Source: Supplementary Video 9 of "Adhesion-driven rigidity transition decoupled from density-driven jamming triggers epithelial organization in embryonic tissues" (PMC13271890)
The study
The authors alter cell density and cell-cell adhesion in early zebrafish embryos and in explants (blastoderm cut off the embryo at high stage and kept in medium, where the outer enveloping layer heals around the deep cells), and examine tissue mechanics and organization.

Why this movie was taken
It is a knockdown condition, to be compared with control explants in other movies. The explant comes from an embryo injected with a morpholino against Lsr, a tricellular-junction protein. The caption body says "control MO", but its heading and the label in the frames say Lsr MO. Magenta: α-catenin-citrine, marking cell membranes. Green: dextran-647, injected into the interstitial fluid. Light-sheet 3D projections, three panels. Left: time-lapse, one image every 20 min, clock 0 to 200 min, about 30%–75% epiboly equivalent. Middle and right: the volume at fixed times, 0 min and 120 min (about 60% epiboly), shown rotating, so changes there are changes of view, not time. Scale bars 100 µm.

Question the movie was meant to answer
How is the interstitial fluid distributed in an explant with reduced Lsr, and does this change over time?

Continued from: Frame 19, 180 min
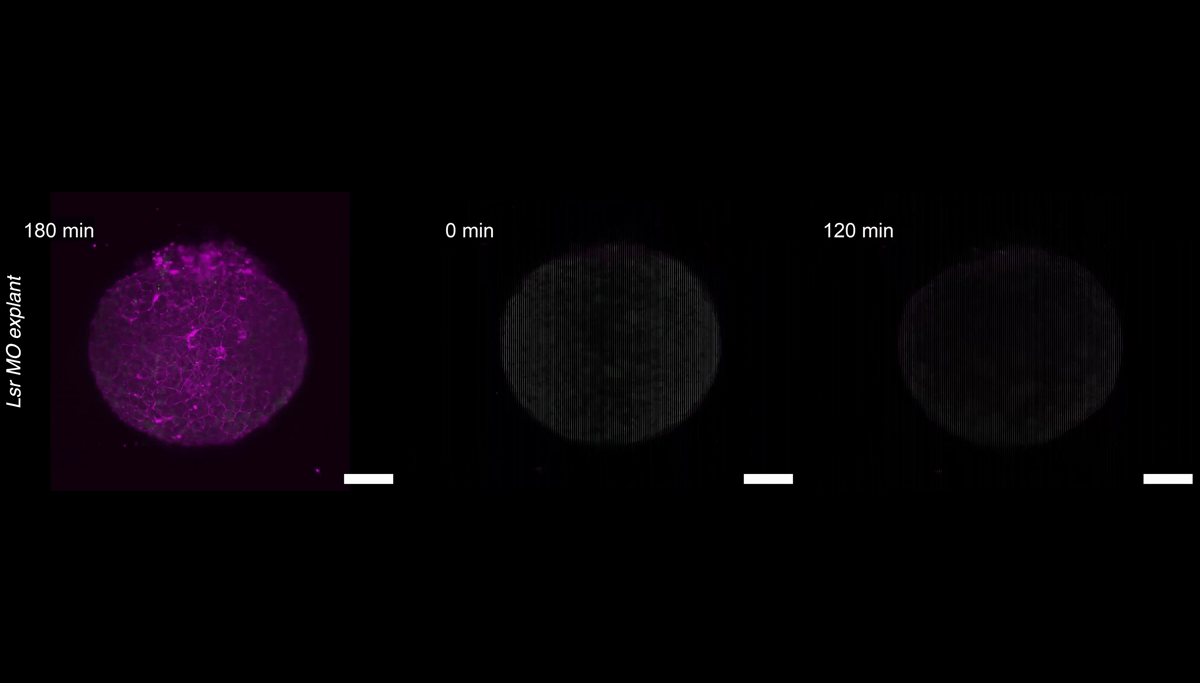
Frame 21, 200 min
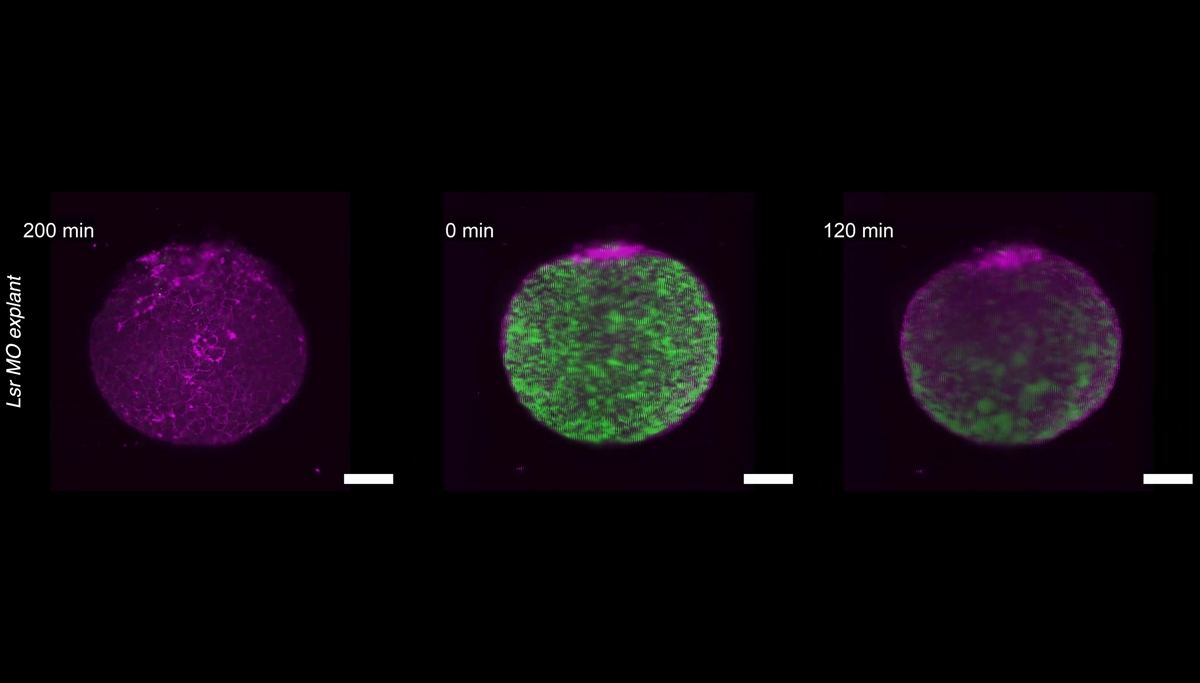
The surface epithelium remains continuous but is still disturbed. α-catenin outlines a mesh over most of the explant, while bright α-catenin clumps are at least as many as at 180 min and cover somewhat more area. Those nearest the α-catenin-rich pole now spread down both adjoining flanks. At mid-surface, where two clumps stood at 180 min, there is a cluster of closed rings with thick, beaded α-catenin borders and interiors of roughly 20–25 µm, not clearly smaller than the neighbouring cells. These may be cells tightening junctions around a damaged or extruding neighbour, or a patch being repaired, although no extrusion is visible and 20 min sampling cannot trace which cells formed it.

Dextran is almost undetectable, at about 7% of its starting signal, whereas the control-morpholino explant keeps about 40% and a large lumen. The final fluid distribution here is therefore unknown; the stable outline, within about 3% of its first area, gives no sign of collapse.

The fixed volumes give the firmer comparison: fluid spread among gaps throughout the tissue at 0 min, then patchy pools away from a fluid-poor pole at 120 min. Deep-cell gaps probably closed unevenly in that time, as in the control, but the fluid did not gather into a single lumen as it did there. That failure is what plausibly follows from Lsr loss.

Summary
The explant's deep cells adhere through cadherin and α-catenin, and interstitial fluid fills the gaps their contacts leave, beneath the sealing enveloping layer. At 0 min, dextran filled angular, partly connected pockets throughout the visible tissue. From 20 to 60 min these shrank first near the α-catenin-rich pole, probably the healed cut, then in the middle, while broader patches stayed on the flanks and opposite half. Fluid coarsened into fewer, larger pools by 80 min, but coarsening then stalled and the pools kept being remodelled. By 120 min, patchy pools remained mainly away from the fluid-poor pole. Spreading contacts probably closed gaps unevenly, although tracer loss contributes. Between 140 and 160 min dextran nearly halved, and it nearly halved again by 180 min, exposing a continuous polygonal mesh, probably enveloping-layer cells. Over the same time the α-catenin-rich patch at the pole broke up and α-catenin clumps appeared and multiplied on the surface. By 200 min a cluster of thick-walled rings stood at mid-surface and dextran was almost undetectable. The outline stayed nearly constant, giving no sign of collapse.

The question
Largely answered up to 120 min. In this Lsr-morpholino explant, fluid begins dispersed among many small gaps, is lost first near the α-catenin-rich pole, coarsens for about 80 min, and then stays scattered in several pools, mainly in the opposite half and periphery. At 120 min no pool exceeds about 90 µm in equivalent diameter (4% of the projected explant) in the rotating views measured. The control-morpholino explant (Supplementary Video 8) starts from a similar dispersed state, also empties first near its pole, but gathers its fluid into a broad pool by 80 min and a single lumen about 200 µm across by 120 min (about 17% of the projected explant). Lumen formation therefore fails here, consistent with an effect of Lsr knockdown, while the early polarity is not specific to it. The Marveld2a-morpholino explant (Video 10) is intermediate, with several smaller pools that later fade. Each is one example. After about 140 min the tracer is too weak to locate fluid, and dimming cannot be converted into volume.

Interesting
1. Fluid is lost from one pole first, here and in the control. Cells there may adhere more strongly: in intact embryos, Nodal-receiving marginal cells become more adhesive and their closing tricellular contacts collapse the fluid network (PMC13278970). Leakage through the healed cut is the alternative. The pattern is fairly certain, the cause is not. Test: mark the margin, inhibit Nodal, measure contact angles, and look for dextran escaping into the medium.

2. Dextran falls about 44% between 140 and 160 min, and again by 180 min, while explant size holds and the control loses only about a tenth each time. A dextran-bright speck on the surface does not fade to match, so bleaching alone is unlikely; leakage through weakened tricellular corners or damaged surface cells is the better guess. If the barrier leaks earlier too, fluid may fail to gather because it escapes, rather than because deep-cell gaps cannot drain. Test: add dextran outside to measure permeability, restore Lsr only in the enveloping layer, and segment gaps with a membrane label.

3. A cluster of thick-walled α-catenin rings is present at 200 min, where two α-catenin clumps lay at 180 min. It may be a contractile response around a damaged or extruding cell, possibly favoured by weak tricellular corners. The cluster is clear, its origin a guess. Test: image myosin and a death marker every minute in control and Lsr-depleted explants.

